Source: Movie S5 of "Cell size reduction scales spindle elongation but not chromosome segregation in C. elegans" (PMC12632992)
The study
The authors film cell divisions from the 2- to the 64-cell stage and combine imaging, laser ablation, electron tomography and modelling to ask how spindle and chromosome movements relate to cell size and what forces drive them.

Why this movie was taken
It is an example of femtosecond stereotactic laser ablation (FESLA) in a wild-type embryo. Microtubules between a spindle pole and the chromosomes are cut at t = 0 s; two red arrows mark the cut at that time. The strain carries mCherry::γ-tubulin (spindle poles), mCherry::histone (chromosomes) and GFP::β-tubulin (microtubules). The movie is a single greyscale panel, apparently the mCherry channel, so poles and chromosomes are both white and microtubules are not seen. The box appears to mark the targeted spindle; neighbouring cells are also in view. Spinning-disk confocal; the exact cell stage is not stated for the movie. Printed clock from -27 to 102 s, 42 frames, about 3 s apart. Scale bar 10 µm.

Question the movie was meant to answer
How, if at all, do the spindle poles and the chromosomes move differently after the cut compared with before it?

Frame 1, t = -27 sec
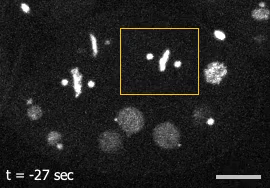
In this early C. elegans embryo, each dividing cell builds a small bipolar spindle. Two centrosomes, marked by γ-tubulin, nucleate microtubules that reach inward to the chromosomes and outward toward the cortex, while histone marks the chromatin. From other work, the chromosomes are holocentric, so kinetochores line the whole pole-facing surface of each plate. In anaphase the sister sets separate, and pulling by cortical dynein, pushing by microtubules between the chromosomes, and shortening between chromosomes and poles could all contribute. Cutting the microtubules between one pole and the chromosomes tests which link carries force: if the pole tows its chromosomes, they should lag once it is severed; if they are driven from the midzone, they should keep going.

The targeted spindle is now in metaphase. Its chromosomes form one compact plate midway between two poles about 6.4 µm apart, with no sister separation yet, so the opposing forces are probably near balance. The microtubules joining them are not visible in this channel. Neighbouring cells are out of step, as expected from lineage-specific cycle timing. One neighbour holds a tight metaphase plate; a second, probably in late prometaphase, still has looser chromosomes at one end of its plate. One nucleus has condensing chromatin, a large mitotic-looking pole sits beside chromatin that is out of focus, and several round, diffuse nuclei with a small adjacent centrosome are in interphase or early prophase.

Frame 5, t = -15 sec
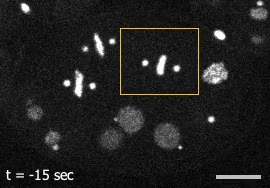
The targeted spindle is still in metaphase, but it is lengthening. Its poles move from about 6.4 to 7.1 µm apart, mostly in the first 6 s, while the chromosomes stay in one plate that becomes slightly shorter. The distance from each pole to the plate therefore grows on both sides. This could be late-metaphase elongation, with outward pull on the poles stretching the still-connected halves, though the spindle swinging into the focal plane could account for part of it. The whole spindle also drifts about 1 µm and rocks by roughly 10°, which suggests that uneven astral forces, probably cortical dynein, are already acting on the poles before the cut.

The late-prometaphase neighbour finishes congression: chromosomes protruding from one end of its plate, most clearly at −24 and −21 s, are drawn into line by −15 s while its poles keep their spacing. The nucleus with condensing chromatin becomes irregular in outline, perhaps approaching envelope breakdown.

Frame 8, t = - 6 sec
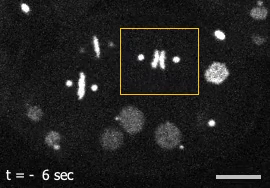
The targeted cell has entered anaphase: its sister chromatids have lost cohesion, presumably by separase cleavage once the APC/C became active, and are moving apart. The plate is still single at −12 s apart from slight broadening. By −9 s the sisters have parted at both ends but still touch in the middle, and by −6 s they form two nearly distinct plates about 1.5 µm apart. The poles separate faster as this happens, from about 7.1 to 7.9 µm.

Each plate's centre stays roughly 3.2 µm from its pole, only slightly less than in metaphase, and part of that drop comes from one plate becoming two. So chromosomes and poles move outward largely together, which is anaphase B-like. Towing by the poles and pushing from the midzone would both produce this pattern, so only the coming cut can separate them.

The neighbouring spindles remain in metaphase, showing that anaphase onset is timed cell by cell. The condensing nucleus is round again, so its earlier irregularity did not signal envelope breakdown.

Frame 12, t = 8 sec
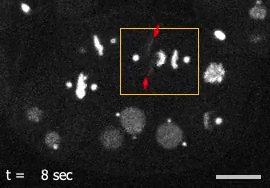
The cut uncouples the poles from the chromosomes. In the 6 s before it, sister plates moved from about 1.5 to 3.0 µm apart while each stayed about 3 µm from its pole. By 8 s after, the severed pole has shot outward, its gap to its chromosomes widening from about 3.2 to 5.6 µm, and pole separation has grown from about 9.2 to 11.4 µm. Sister separation, however, nearly stalls at about 3 µm.

The severed plate does not just lag: it moves over 1 µm the other way, following its sister and the intact pole, which stay 2.7–3.0 µm apart. Cortical dynein is probably pulling the freed pole outward, while a midzone link holds the sisters together. This favours towing by the poles over midzone pushing at this stage, although laser damage could contribute. The severed plate, already slightly bent at 0 s, bows further toward the midzone and more strongly than its sister, consistent with an inward pull at its centre.

Nearby, the condensing nucleus becomes slightly smaller and lobed with resolved chromosomes. Two rounder nuclei each now show a second centrosome, so their duplicated centrosomes lie about 6 µm apart in prophase. A curved band of chromosomes also comes into focus beside the large lone pole, identifying another dividing cell.

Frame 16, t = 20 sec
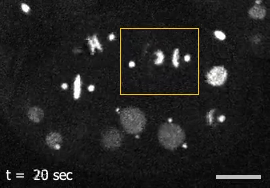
The severed pole soon runs out of outward travel, while the chromosomes slowly begin separating again. Pole separation rises from about 11.4 to 12.5 µm by 14 s, then plateaus; the freed pole also swings more than 1 µm sideways, as expected if unevenly placed cortical dynein pulls on its surviving astral microtubules. The sisters hold near 3 µm until 11 s, then reach about 3.6 µm by 20 s, mostly because the severed plate edges back toward its pole. With over 6 µm still between them, this could be midzone pushing or microtubules regrowing across the cut. The other plate stays about 2.6 µm from its intact pole.

An uncut neighbour provides a comparison: its sisters part at the ends by 20 s as its poles spread from about 7.1 to 8.1 µm, again coupling anaphase onset to pole separation. A second neighbour's metaphase plate broadens and shows a projection at one end at 8–11 s, then is tight again by 17 s; a chromosome may have slipped out of line and been recovered, or the tilted plate was sampled at another depth. The condensing nucleus is rounder again but continues to shrink, by about 15% in area since the cut, as its chromatin compacts.

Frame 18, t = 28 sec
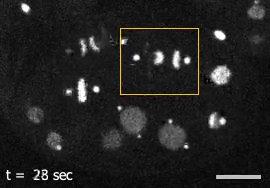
The severed pole is now moving back toward its chromosomes and the spindle axis. Its gap to the plate narrows from about 6.3 to 5.1 µm and pole separation falls from 12.4 to 11.4 µm, while the sisters, still held in step, change little (3.7 to about 3.9 µm). Microtubules regrowing across the cut could be rejoining pole and plate, or cortical pulling may be easing. The severed plate stays bowed toward the midzone.

The neighbour in anaphase looks as if it was cut too, probably between 23 and 28 s, where the clock skips as it did at the first cut and a similar faint haze appears between plate and pole. One pole leaps more than 2 µm outward, its gap to the nearest plate roughly doubling from about 3.5 to 6.7 µm. Both plates shift 1.2–1.5 µm the opposite way with the other pole, which stays about 3.4 µm from its plate. The first cut gave the same response, supporting pole towing, but this cell no longer serves as an uncut comparison. The condensing nucleus shrinks further, to about three quarters of its area at 0 s.

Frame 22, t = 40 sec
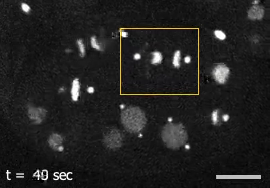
The sister chromosomes are separating again, now with almost no help from the poles. In the targeted spindle the distance between plates grows from about 3.9 to 4.5 µm while pole separation holds or dips slightly, from about 11.4 to 11.2 µm. Almost all the motion is in the severed plate, which closes on its pole from about 5.0 to 4.3 µm; the other plate and its pole barely move. A pushing midzone could do this if the intact pole holds its own plate, but regrown microtubules could equally be reeling in the severed one. In the one-cell embryo the midzone acts mainly as a restraint: cutting it speeds poles and chromosomes apart (PMC12621997). The severed plate's edges still lead its centre poleward, fitting pull at the rim or midzone drag at the centre.

The second apparently cut spindle recovers similarly: its sisters part from about 2.3 to 3.3 µm, both moving outward. Its freed pole swings 1.5 µm sideways but stays about 6.7 µm from its plate, so shortening of that gap does not explain the movement and midzone pushing becomes more plausible.

The remaining neighbour stays in metaphase, its whole spindle shifting over 1 µm, probably under uneven astral pulling. The condensing nucleus loses its round outline and contracts into an angular chromosome mass, so its envelope is probably breaking down.

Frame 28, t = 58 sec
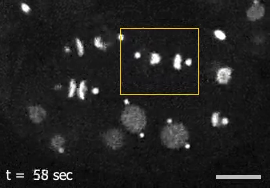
The neighbour that had stayed in metaphase now enters anaphase with no sign of being cut, giving a fresh comparison. Its plate broadens by 49 s, splits at the ends first by 52 s, and by 58 s its sisters are about 2.2 µm apart. Its poles spread in parallel, from about 6.5 to 8.3 µm, while each plate stays roughly 3 µm from its pole. At onset this intact spindle again moves poles and chromosomes as a unit, at about the targeted cell's pre-cut speed.

The targeted spindle is far slower: its sisters go from about 4.5 to 5.0 µm over 18 s, with poles nearly steady at 11.2–11.4 µm. The severed gap closes slightly to about 4.0 µm.

The second apparently cut spindle gains about 1 µm of sister separation although pole separation falls from about 13.0 to 12.2 µm, because its freed pole swings back and its gap narrows from 6.7 to 4.9 µm. Pole spreading therefore cannot drive this late movement; midzone pushing or regrown microtubules pulling pole and plate together both could.

In the formerly condensing nucleus the chromosomes draw into a mass little more than half its area at the time of the cut, which fits prometaphase after envelope breakdown.

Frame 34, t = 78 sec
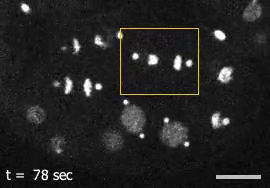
Pole and chromosomes now travel together again in the targeted spindle. The severed gap stays near 4.0 µm while pole separation grows from about 11.4 to 12.0 µm and the sisters part from about 5.0 to 5.5 µm. Regrown microtubules have probably rejoined plate and pole, although midzone pushing on both would look similar. The second cut spindle behaves alike: its sisters and poles each separate by about 0.5–0.8 µm, and its freed pole's gap narrows only slightly, to about 4.7 µm. Reeling-in therefore explains little of this interval's movement.

The neighbour with no sign of a cut moves much faster. The clock skips again at 61–66 s, but no pole recoils, so it still serves as the uncut comparison. Its sisters go from about 2.2 to 4.3 µm apart, fastest before 66 s, while its poles spread only from about 8.3 to 9.3 µm. Both pole–plate gaps shorten, from about 3.0 to 2.5 µm, so an anaphase A-like component, possibly microtubule shortening or changing centrosome shape, now contributes alongside pole separation. This agrees with other work, in which anaphase A contributes more with each early division, up to about half of segregation at the 64-cell stage (PMC12621997).

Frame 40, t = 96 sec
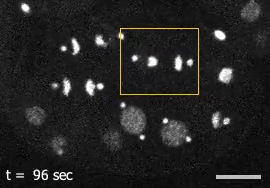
All three anaphase spindles are slowing, and in each the poles and chromosomes now move mostly together. The targeted spindle's sisters part only from about 5.5 to 5.8 µm as its poles go from about 12.0 to 12.3 µm, and its severed gap stays near 4.0 µm. The link between that pole and its plate therefore seems stable but longer than the intact side's 2.6 µm; regrown microtubules probably form it. The second cut spindle also gains only about 0.3–0.5 µm, its freed pole still about 4.8 µm from its plate.

The intact spindle slows too: its sisters go from about 4.3 to 5.2 µm and its poles from 9.3 to 10.0 µm, with little further gap shortening. Slowing is thus partly normal late anaphase. Still, it passed 5 µm about 40 s after its sisters began to part, whereas the targeted sisters needed nearly 70 s, mostly because they stalled after the cut.

In a neighbouring prophase nucleus, the separated centrosome pair steadily rotates by about 10°, perhaps aligning the future spindle through dynein-dependent astral pulling.

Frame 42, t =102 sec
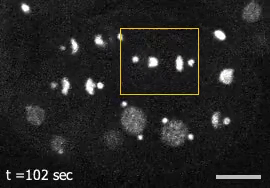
The targeted spindle has almost stopped separating. Its sisters stay about 5.9 µm apart, its poles 12.3–12.4 µm, and the severed gap 4.0 µm against about 2.6 µm on the intact side, so the rebuilt link is holding rather than shortening. The second cut spindle is equally steady, with sisters near 5.6 µm. The intact spindle, earlier in its anaphase, still gains about 0.3 µm of sister separation and slightly less between its poles. All the plates remain condensed.

Across the movie, the cut pole sprang outward while its chromosomes recoiled and stalled, supporting poles towing chromosomes in early anaphase. Sisters later separated slowly without pole spreading, by midzone pushing, regrown microtubules, or both; this channel cannot decide.

Centrosome pairs on two neighbouring nuclei turn about 6° in opposite senses, so the whole embryo is not rotating. One pair continues the steady turn it has made for the past minute, probably orienting its future spindle under cortical dynein; the other only swings back after an equal turn the other way, so it is rocking and has not settled on an axis.

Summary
Centrosomes build a bipolar spindle in each cell, and their microtubules connect the chromosomes to the poles and, through dynein at the cortex, probably to the cell edge. From −27 to −12 s the targeted spindle held one metaphase plate while its poles spread from about 6.4 to over 7 µm. Anaphase began near −9 s. Sisters and poles then moved apart together, each plate staying about 3 µm from its pole. After the cut at 0 s the freed pole sprang outward, reaching 5.6 µm from its plate by 8 s. That plate recoiled over 1 µm toward the intact pole, and sister separation stalled near 3 µm until 11 s. The freed pole drew back by 28 s, and the sisters slowly separated to 4.5 µm by 40 s without pole spreading. Pole and plate then moved together, probably rejoined by regrown microtubules, and nearly stopped at 102 s with sisters 5.8–5.9 µm apart. An uncut neighbour showed coupled onset at 49–58 s, then pole-to-plate gaps shortening from about 3.0 to 2.5 µm. Another nucleus's condensed chromosomes contracted to about half their area between 0 and 66 s, probably passing through envelope breakdown into prometaphase.

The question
Before the cut (−9 to 0 s) poles and chromosomes separate together. Afterwards (0–8 s) they uncouple: the severed pole accelerates outward, its plate moves inward, and the intact pole and its plate stay paired. The sisters later part slowly (11–40 s) while the poles soon hold or retreat, then both move together again (58–102 s). The movie answers how the motion changes clearly, best seen by comparing the −6, 8, 28 and 40 s frames. It answers why only partly. Early towing by poles is supported, but invisible microtubules leave midzone pushing and regrowth unresolved. In the one-cell embryo the midzone mainly restrains separation (PMC12621997); whether that holds here is not shown. Two apparently cut spindles without a cut placed elsewhere cannot exclude laser damage.

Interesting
1. A neighbouring spindle looks cut too, between 23 and 28 s. Its pole leaps outward and its plates recoil 1.2–1.5 µm, much as in the target. This suggests a repeatable response; I am fairly confident of the cut. A third skip in the clock, at 61–66 s, brings no recoil. Ablation logs and cuts placed beside the spindle would test it.

2. Severed plates change shape. The target's, already slightly bent at 0 s, bows further toward the midzone and shortens from about 4.1 to 2.5 µm, becoming round by 78–102 s. Its sister bows less and shortens only to 3.5 µm, so some shortening is normal. Pole-side microtubules may keep plates spread. Confidence is low to moderate, because tilt could mimic this. Three-dimensional imaging with GFP::β-tubulin would help.

3. The severed gap settles near 4.0 µm, against about 2.6 µm on the intact side, and in the second spindle near 4.8 µm. The rebuilt link may carry load yet fail to shorten normally. The difference is clear; the cause is uncertain. Imaging regrowth, re-cutting the link, or ablating the midzone would separate pole attachment from midzone pushing.

